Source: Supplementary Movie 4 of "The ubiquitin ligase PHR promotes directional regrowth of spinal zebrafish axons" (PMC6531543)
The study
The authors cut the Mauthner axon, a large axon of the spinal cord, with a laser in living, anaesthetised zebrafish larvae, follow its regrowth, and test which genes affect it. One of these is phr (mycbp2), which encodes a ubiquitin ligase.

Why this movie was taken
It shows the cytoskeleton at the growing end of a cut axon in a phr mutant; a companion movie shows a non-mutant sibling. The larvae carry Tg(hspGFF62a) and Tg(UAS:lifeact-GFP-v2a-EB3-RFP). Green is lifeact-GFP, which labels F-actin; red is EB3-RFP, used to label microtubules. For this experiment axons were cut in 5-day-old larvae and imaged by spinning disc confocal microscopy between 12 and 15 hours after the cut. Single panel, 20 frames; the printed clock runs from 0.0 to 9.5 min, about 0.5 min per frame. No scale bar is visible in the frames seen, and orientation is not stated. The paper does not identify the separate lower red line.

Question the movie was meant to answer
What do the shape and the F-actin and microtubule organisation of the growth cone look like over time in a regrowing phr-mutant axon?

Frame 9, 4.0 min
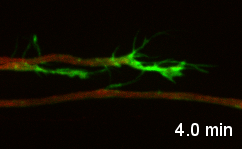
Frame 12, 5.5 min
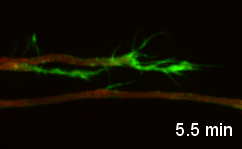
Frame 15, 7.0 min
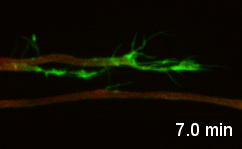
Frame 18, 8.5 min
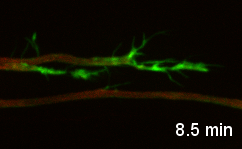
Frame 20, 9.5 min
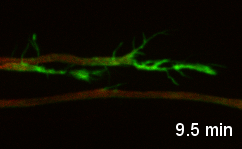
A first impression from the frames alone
The neck stays almost in place while the front moves on, so length seems to be added near the front rather than by stretching the neck. Seen: the filopodium left when the side veil collapses has a base that serves as a natural marker. From about 5 to 9.5 min the base stays nearly the same distance from the thick shaft end, while the distance from base to front grows clearly. The actin clump that appears in the neck at 7.5 to 8 min also stays put. Inference: the proximal neck is probably anchored, and new length is added distal to it. This weakens the summary's idea that the whole strand is drawn out behind a pulling tip. Stretching may be limited to the short, dim link just behind the lobe.

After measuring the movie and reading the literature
Regrowing axon tip advances; its neck stays put
In the two regrowing zebrafish axon tips where it could be tested, one mutant and one not, the thin stalk behind the tip barely moved while the bright actin front moved on by several micrometres, which argues against the whole stalk being stretched evenly.

What could not be tested comes first. Nothing here marks membrane, adhesion or individual microtubules, so anchoring of the neck and the site of membrane addition are inferences. One fit also went against the reading and is given below.

A severed Mauthner axon regrows through a growth cone joined to its shaft by a thin neck. The first reader proposed that the neck stays put and that length is added near the front.

The observation holds in 2 of 2 testable cones, out of four visible in two movies. In the phr mutant, from 5 to 9.5 min, the dense actin front advanced 24.8 px, about 5 um on my scale estimate. The base of the filopodium left by the collapsed veil moved at about 10% of front speed or less. A uniform stretch would have put it about 11 px further on, and the tracker recovers such stretches when simulated. The shaft end shifted by at most half a pixel. In the non-mutant the tissue drifts 3.5 px; after correction, a side bar on the neck moves between -0.19 and +0.05 px/min while the front moves at 4.05 px/min. Even stretching of the whole strand is rejected, and loss of phr is not needed.

The interpretation is partly right. A second filopodium on the rear of the lobe moved at 15-28% of front speed over seven rows, so roughly three quarters of the advance lies beyond it. Against this, an automatic fit that worked in 4 of 9 frames gave about half of front speed. The dim link behind the lobe, where the reader thought stretching might remain, gained only 3-4 px and mainly lost actin signal. "Length added" also needs care: a thin leading filopodium already spanned most of the path (tip 221 to 228), so the dense front largely filled existing space. Before frame 11 the veil edge at this site was still sweeping forward, and the neck clump fades and re-forms, so it is a weak marker. The other two cones do not decide the matter.

The source paper measures growth-cone size, filopodium length and sprout direction; both figures I found for this experiment were viewed and I found no landmark tracking. The question is old. A stationary shaft with growth at the tip is the classic model, and forward-moving mitochondria in cultured and Drosophila axons challenge it. What is left as new is one more case, in regenerating zebrafish axons over minutes. Slow bulk flow damped by adhesion, about 0.1 um/min at the mutant neck, is not excluded.

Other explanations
1) Uniform drawing-out of the whole strand. Test: landmark shift in proportion to distance. Filopodium 1 fails it by about 11 px and the Movie 3 bar does not move forward after drift correction. The a check fit for filopodium 2 alone would allow it. About 3%.

2) Graded stretch or bulk flow damped by adhesion. For: filopodium 2 creeps faster than filopodium 1, and a check gives it half of front speed. Against: rows at the strand edge give about a fifth, and Movie 3 gives none. Possible as a minor part; as main mode about 12%.

3) Filopodia stuck to tissue while the neck slides past their bases. The Movie 3 bar joins a parallel filament, so tethering is plausible. Not testable without a membrane mark. About 10%.

4) Lifeact redistribution into an existing thin process rather than new length. Partly true (+7 px filopodium tip against +25 px dense front); folded into the best explanation.

5) Drift, bleaching or threshold artefact. Drift was real in Movie 3 (3.5 px forward) and is corrected; at most 0.5 px at the shaft end in Movie 4. Front speed is 4.8-5.6 px/min over three thresholds. Rejected.

6) A phr-specific effect. Not needed: seen in the one testable non-mutant cone. With one cone per genotype, a difference in degree cannot be judged.

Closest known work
Nearest: PMC3823856 (opened; Drosophila axons in vivo and in culture). It states the classic model (stationary meshwork, growth at the tip) and the rival stretch-and-intercalated-growth model, finds docked mitochondria moving forward in vivo, and cites zebrafish and grasshopper work with stationary axonal microtubules in vivo. Same question and landmark logic; differs in marker, species and conclusion. Left as new: only the case, a regenerating zebrafish Mauthner axon followed by actin landmarks near the tip.

PMC5544698 (opened; chick, Aplysia): bulk forward microtubule movement with elongation; unknown in vivo.
PMC11524947 (opened): flow decays behind the growth cone through adhesion; peak distal-axon flow 0.5 um/min, against about 0.1 um/min here at base 1.
PMC3121664 (opened; zebrafish sensory axons): shaft filopodia and consolidation; no landmark tracking in the passages read.
PMC7347967 (opened; review): none in the passages read.

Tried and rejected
- A first drift script failed and was replaced by window correlation with synthetic-stretch controls.
- Automatic base fitting for filopodium 2 worked in only 4 of 9 frames (2.55 px/min, against the reading); row-by-row tracking over seven rows replaced it. Both are reported.
- The first Movie 3 drift window was unreliable; red debris gave a usable drift (corrected and controlled in a check, after the rest of the a check script failed).
- Lower-left lobe of Movie 4: a proximal filopodium is at x=45-50 whenever detected (not in every frame) while the lobe front goes 67 to 95 (frames 1-14), then falls back to 87; another filopodium moves back from 43 to 40. Too close to the lobe's origin to test stretching; not counted.
- Neck-clump window correlation was unreliable. The red channel was not used for the tip: it bleaches (19.5 to 13.0) and may contain green bleed-through.

